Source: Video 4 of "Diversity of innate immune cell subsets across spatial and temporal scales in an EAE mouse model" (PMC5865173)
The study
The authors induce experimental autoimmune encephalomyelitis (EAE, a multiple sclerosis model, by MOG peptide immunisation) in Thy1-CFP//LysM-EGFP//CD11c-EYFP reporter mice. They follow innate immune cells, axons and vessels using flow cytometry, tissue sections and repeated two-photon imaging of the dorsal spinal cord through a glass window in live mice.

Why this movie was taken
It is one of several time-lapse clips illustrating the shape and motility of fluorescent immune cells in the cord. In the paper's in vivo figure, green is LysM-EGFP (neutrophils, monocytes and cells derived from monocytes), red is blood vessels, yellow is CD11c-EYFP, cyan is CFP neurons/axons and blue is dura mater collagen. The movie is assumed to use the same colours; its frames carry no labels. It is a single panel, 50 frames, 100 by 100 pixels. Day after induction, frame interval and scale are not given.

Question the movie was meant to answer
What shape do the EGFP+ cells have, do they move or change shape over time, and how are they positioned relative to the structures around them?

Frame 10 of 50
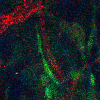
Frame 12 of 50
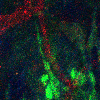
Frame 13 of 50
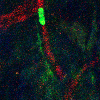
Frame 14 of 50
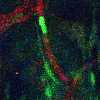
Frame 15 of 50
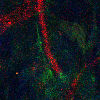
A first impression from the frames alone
A blood leukocyte plugs the thin vessel, creeps, then is released. Seen: a very bright EGFP+ rod about three times longer than wide fills the lumen at frame 13, and blood label is missing where it sits. At frame 14 it has moved under half its length, its leading half is narrower, and label has refilled behind it. By frame 15 it has left and the lumen is fully labelled. Known: neutrophils are usually the brightest LysM-EGFP cells and must deform in capillaries. Inference: a neutrophil squeezed through, held up flow briefly, then was released. It outshines most of the tissue EGFP+ cells, which fits a circulating neutrophil next to settled cells with less EGFP. A waist at frame 13 leaves two cells in file possible. Short plugs like this could add to hypoperfusion in EAE cord.

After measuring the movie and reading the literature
White blood cell fills a thin vessel briefly
In the inflamed spinal cord of one living mouse, one bright rod-shaped white blood cell fills a thin vessel in two frames of a movie and appears to move only half its length between them, and a fainter cell-like spot then lies at the far end of the vessel for two more frames; whether blood flow stopped was not measured.

Flow was not measured and cannot be from this file, so 'plugs' and 'is released' remain untested. What can be judged is one event: one rod, in one vessel, in 2 of 50 frames, in 1 of 5 movies.

The movie was made to show a still, bipolar EGFP+ cell beside a thin vessel in day-16 EAE cord. The rod inside that vessel is real. There is no drift or repeated frame. It is about 19-20 px long and 6 px wide, keeps its area (91, then 93 px), and advances about 8.5 px, under half its length. Its width matches the dye column. Plasma dye is clearly depleted there in frame 13, but only partly in frame 14. This is very probably a leukocyte filling, or nearly filling, a narrow lumen. The narrower front is about 1 px and the signal is clipped; tissue cells also reach the ceiling, so brightness does not identify a neutrophil.

The ending needs correction. The reader says the cell had left by frame 15. A small green spot lies on the vessel line at its lower end in frame 15 and slightly further on in frame 16, at 10 and 8 robust SDs of local contrast; frame 28 is the only other one (visible). I placed that measurement after seeing the spots. The cell may have moved on quickly and slowed again where the vessel leaves focus, or the spot may be another cell.

Three results count against reading this as a plug. Thin-vessel dye is bright in frames 13-16, but equally bright in 3, 34-35 and 43-47 with no visible cell. The lower end is also dark in frames 13, 34, 35 and 45 without a spot. None of the four other movies shows a clear case in sampled frames. For it: if 50 frames evenly cover the legend's 10 minutes, one cell moved half its length in about 12 s. Two cells passing separately, or scan motion lengthening the rod, are not fully excluded.

The paper reports cells flowing or rolling in vessels, but not this, in the text and figures examined; Supplementary Figs 4-5 were read by legend only. The nearest opened work shows brief capillary stalls in cortex and monocytes crawling inside EAE cord vessels. EAE hypoperfusion is known; linking it to this event is speculation. What is left is one example of a known kind. Line scans of red cell flux, a z-stack and Ly6G labelling would decide it.

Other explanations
1. Two different cells in 13 and 14, each passing quickly (about 12%). For: a long interval against normal transit. Against: 0 of the other 48 frames has a rod there; matching area and ordered positions; a fast cell should streak, as streaks in Video 1 suggest.
2. Rod lengthened by motion along the slow scan axis (about 10% as a major contributor). The vessel is almost parallel to it, so length alone does not prove deformation; the lumen-matched width argues for filling.
3. Two cells in file (about 15%). For: frame 13 waist. Against: no clear waist in frame 14; the signal is clipped.
4. Cell outside the lumen (about 4%). Against: dye gap and coaxial position; the bipolar perivascular cell runs beside the vessel.
5. Spot in 15-16 is another cell or tissue revealed by focus (about 40%). Against the focus version: other lower green structures are dim in 15-16, and frames with similarly dim lower green (3, 13, 34, 46, 48) show no spot. A different cell cannot be excluded.
6. Artefact or splice (about 1%): no drift, no repeated frames.
7. Bright dye is ordinary haematocrit or focus change: cannot be excluded, and it recurs without a cell. Linear focus markers explain 15% of its variance.

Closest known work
Nearest opened: PMC10495839 (passages): Bessel-beam two-photon imaging of mouse cortical capillaries; brief stalls, most under 8 s. Same: transient stops in capillaries. Differs: cortex, not EAE; stalls defined by stationary red cell shadows, which I could not test.
Nearest in the same tissue, opened: PMC5332504 (passages): CX3CR1-GFP monocytes crawling inside EAE spinal cord vessels. Same: slow GFP+ cells in EAE cord vessels. Differs: wall crawling; no plugging in the passages read.
PMC7737229 (opened, passages): hypoperfusion in EAE rat cord, not tied to leukocyte plugs in the passages read.
Not opened, abstract openings only: PMC11710454 (neutrophils obstruct about 2% of cortical capillaries in APP/PS1 mice); PMC8962364 and PMC11537984. PMC6508667 could not be opened.
Left as new: a single visual example of an EGFP+ leukocyte filling a thin vessel in EAE cord.

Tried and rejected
Dye brightening as a plug signature: also in frames 3, 34-35 and 43-47 without a cell; rejected. Dark lower end as a plug signature: also in 13, 34, 35 and 45 without a spot; rejected as specific. Plain difference from the median at the lower end was confounded by focus (flagged 5, 20, 25, 28, 31), so a local centre-surround measure was used, which flagged 15, 16 and 28. Brightness for neutrophil identity: rejected because of clipping. Size in micrometres: no scale bar for Video 4. Stationary red cell shadows were not tested; the frames are too noisy and too far apart to give flux.

